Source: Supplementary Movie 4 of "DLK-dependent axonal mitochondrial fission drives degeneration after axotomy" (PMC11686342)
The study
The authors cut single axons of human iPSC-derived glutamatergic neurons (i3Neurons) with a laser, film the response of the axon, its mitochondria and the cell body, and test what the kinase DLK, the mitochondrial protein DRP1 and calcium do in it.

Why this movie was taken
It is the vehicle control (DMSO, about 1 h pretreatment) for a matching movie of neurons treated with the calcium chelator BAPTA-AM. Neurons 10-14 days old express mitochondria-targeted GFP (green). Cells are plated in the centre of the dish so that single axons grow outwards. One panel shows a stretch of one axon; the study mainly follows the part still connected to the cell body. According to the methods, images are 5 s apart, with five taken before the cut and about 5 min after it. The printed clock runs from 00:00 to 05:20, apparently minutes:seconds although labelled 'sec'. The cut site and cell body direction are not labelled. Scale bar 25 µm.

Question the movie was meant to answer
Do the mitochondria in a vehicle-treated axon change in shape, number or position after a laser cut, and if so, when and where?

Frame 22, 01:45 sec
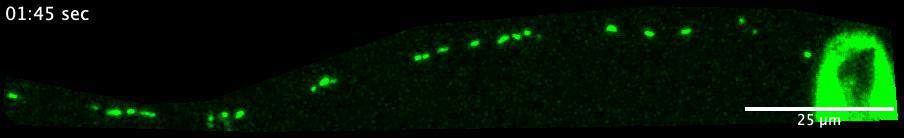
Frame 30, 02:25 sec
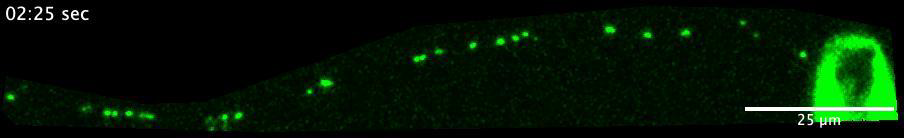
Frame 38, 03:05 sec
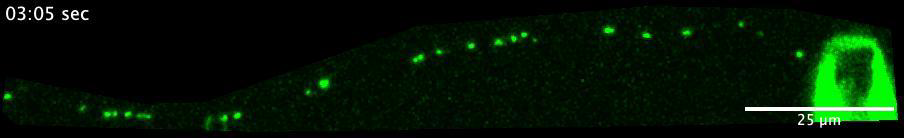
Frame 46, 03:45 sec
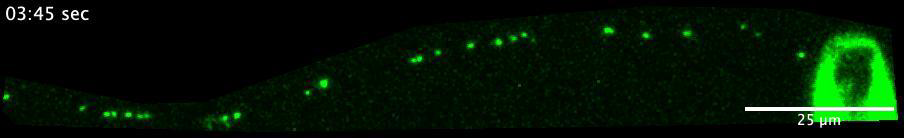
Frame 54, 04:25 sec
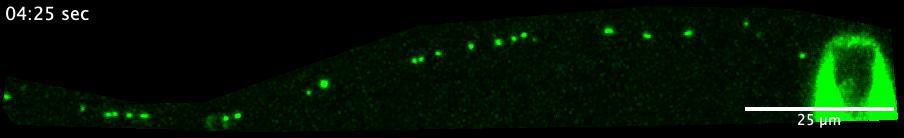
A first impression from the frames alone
Part of the bent cluster becomes a dim, diffuse, possibly loop-like body while its neighbours condense into bright dots. The cluster starts as bright bent segments with short off-axis legs. From about 02:05 the away-side part turns hazy and displaced off the axon line, and in late images it looks like a faint loop, while adjacent pieces become compact. This is a different outcome from the shortening elsewhere. Known from other work: stressed mitochondria can swell, form rings or lose matrix protein. Inference: it could be swelling with diluted GFP, a ring-shaped mitochondrion, local permeability transition, engulfment, or simply movement out of focus into a branch or swelling.

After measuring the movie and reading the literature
One mitochondrial fragment spreads instead of condensing
In one cut axon, one piece of a bent mitochondrial cluster sheds a fragment, slips sideways and spreads into a dim arch while its two neighbours shrink to dots; it loses no more fluorescence than the rest of the axon, and whether it bent, drifted out of focus or swelled cannot be told from this movie.

First, what could not be tested: there is no z-stack, axon marker or membrane marker, so the cause of this appearance is open. What follows is one cluster in one axon.

When a human axon is cut, its mitochondria shorten and break into dots. About 102 µm from the cut, one of three parts of a bent cluster does something else: it turns hazy while the other two condense.

The haze is real. Between frames 16-20 and 51-55 this part falls from a peak of 148 to 68 and widens from 37 to 84 pixels at half-maximum, while its neighbours keep their peaks and shrink. Its narrow width grows from 1.6 to 2.4 pixels as theirs falls to 1.5. It lasts over forty frames.

The sequence has two steps. At frame 11 a fragment leaves and travels away from the cut at 0.25 µm/s to the next group, carrying about what the part loses in that step. The remainder then moves 0.5-1 µm off the axon line. From there its total signal falls to 0.61±0.03, against 0.70 and 0.64 for its neighbours and 0.50-0.58 for six other groups on the axon. This is the fade of the whole axon, probably bleaching, so a selective leak is not supported.

The loop is not a ring: it is an arch between two pieces, open below, and the authors' crop cuts off whatever lies beyond.

The leading reading, at about 45%, is ordinary movement: the piece bends or slips sideways in a branch or side pocket, perhaps partly out of focus. An off-axis leg existed before the cut, and blurring the earlier image roughly reproduces the later one. Against it, the kept signal is not what strong defocus under optical sectioning should give, the piece truly widens, and its neighbours stay sharp. Swelling with retained GFP fits those numbers and stays at about 30%; the changing, thread-like outline speaks against it.

None of four other movies shows a clear equivalent on the axon. A search set up after seeing this case recovers it, and also flags a weak pair in this movie and a corner object in Movie 5.

The paper prints this axon in Supplementary Fig. S1d, where the arch is visible but not mentioned. The nearest other paper opened reports axotomy-induced fragmentation (PMC8209475). What is new is only the description of one piece; interest is low until a z-stack with an axon marker exists.

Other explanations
Swelling with retained, diluted GFP, about 30%. For: lower peak, larger area, greater width, conserved total. Against: the outline changes between limb, C and arch, the piece moves off axis, and the print looks thread-like. Not excluded.

Ring or loop-shaped mitochondrion, about 10%. For: a real pit between A and B. Against: it lies between two pieces, is open below, is cut by the crop, and no stable hole lies in A.

Permeability transition or matrix leak, about 5%. Against: A's fade (0.61) lies within the axon's range of 0.50-0.70, and the only step is the departing fragment. A is 0.09 below B, so a small loss is possible.

Engulfment or mitophagy, about 4%. Untestable with one marker.

Codec or display only, about 3%. Against: over 40 frames and the printed figure.

Other, about 3%.

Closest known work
Nearest: PMC11686342 (source, opened): same axon, shrinkage and fission, the arch printed in S1d. Left as new: only the description that 1 of 3 parts of one cluster spreads with conserved signal after shedding a fragment.

PMC8209475 (opened, passages): axotomy causes Drp1-dependent fragmentation of axonal mitochondria with mitochondrial calcium uptake. Same injury and fragmentation; the passages read do not describe a piece turning diffuse.

PMC5762872 (opened, passages): uncoupled mitochondria become indented spheroids that look like rings, without fission. Differs: uncoupler, MEF and HeLa cells, compact bodies.

PMC8612704 (opened, passages): injured mouse sensory axons, stalling and depolarisation over hours, mitochondria in axon swellings. Differs in time scale.

PMC4865487 (not opened, abstract): mitochondrial transport in axons.

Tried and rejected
Early reference ROIs missed or cut off mitochondria; replaced by segmented groups with local background. First tracking of the fragment locked on its bright neighbour; redone. The group-level 'dimmer but wider' search merged A with B and C and so missed the known case. The per-object search recovers A (peak ratio 0.51, area 39 to 58 px). It covers 121 objects, 23 in this movie and 98 in the other four, of which at least 12 are scar pieces in Movie 11. Other objects that dim and widen by 1.2-fold or more: a weak pair nearer the cut in this movie (x 753, peak ratio 0.41, area 19 to 34), a corner object in Movie 5, one mitochondrion in Movie 11 that moved away (signal ratio 0.07), and scar pieces; one in Movie 5 is just below (26 to 31). So A is rare but not formally unique, and thresholds were set after seeing it. In Movie 5 (BAPTA) off-axis pieces stay compact and one fading piece shrinks (42 to 34 px). My first draft called this an imaging artefact; conserved signal and the width test do not support that, so it was withdrawn. Fig. S1d could not be measured against movie frames.

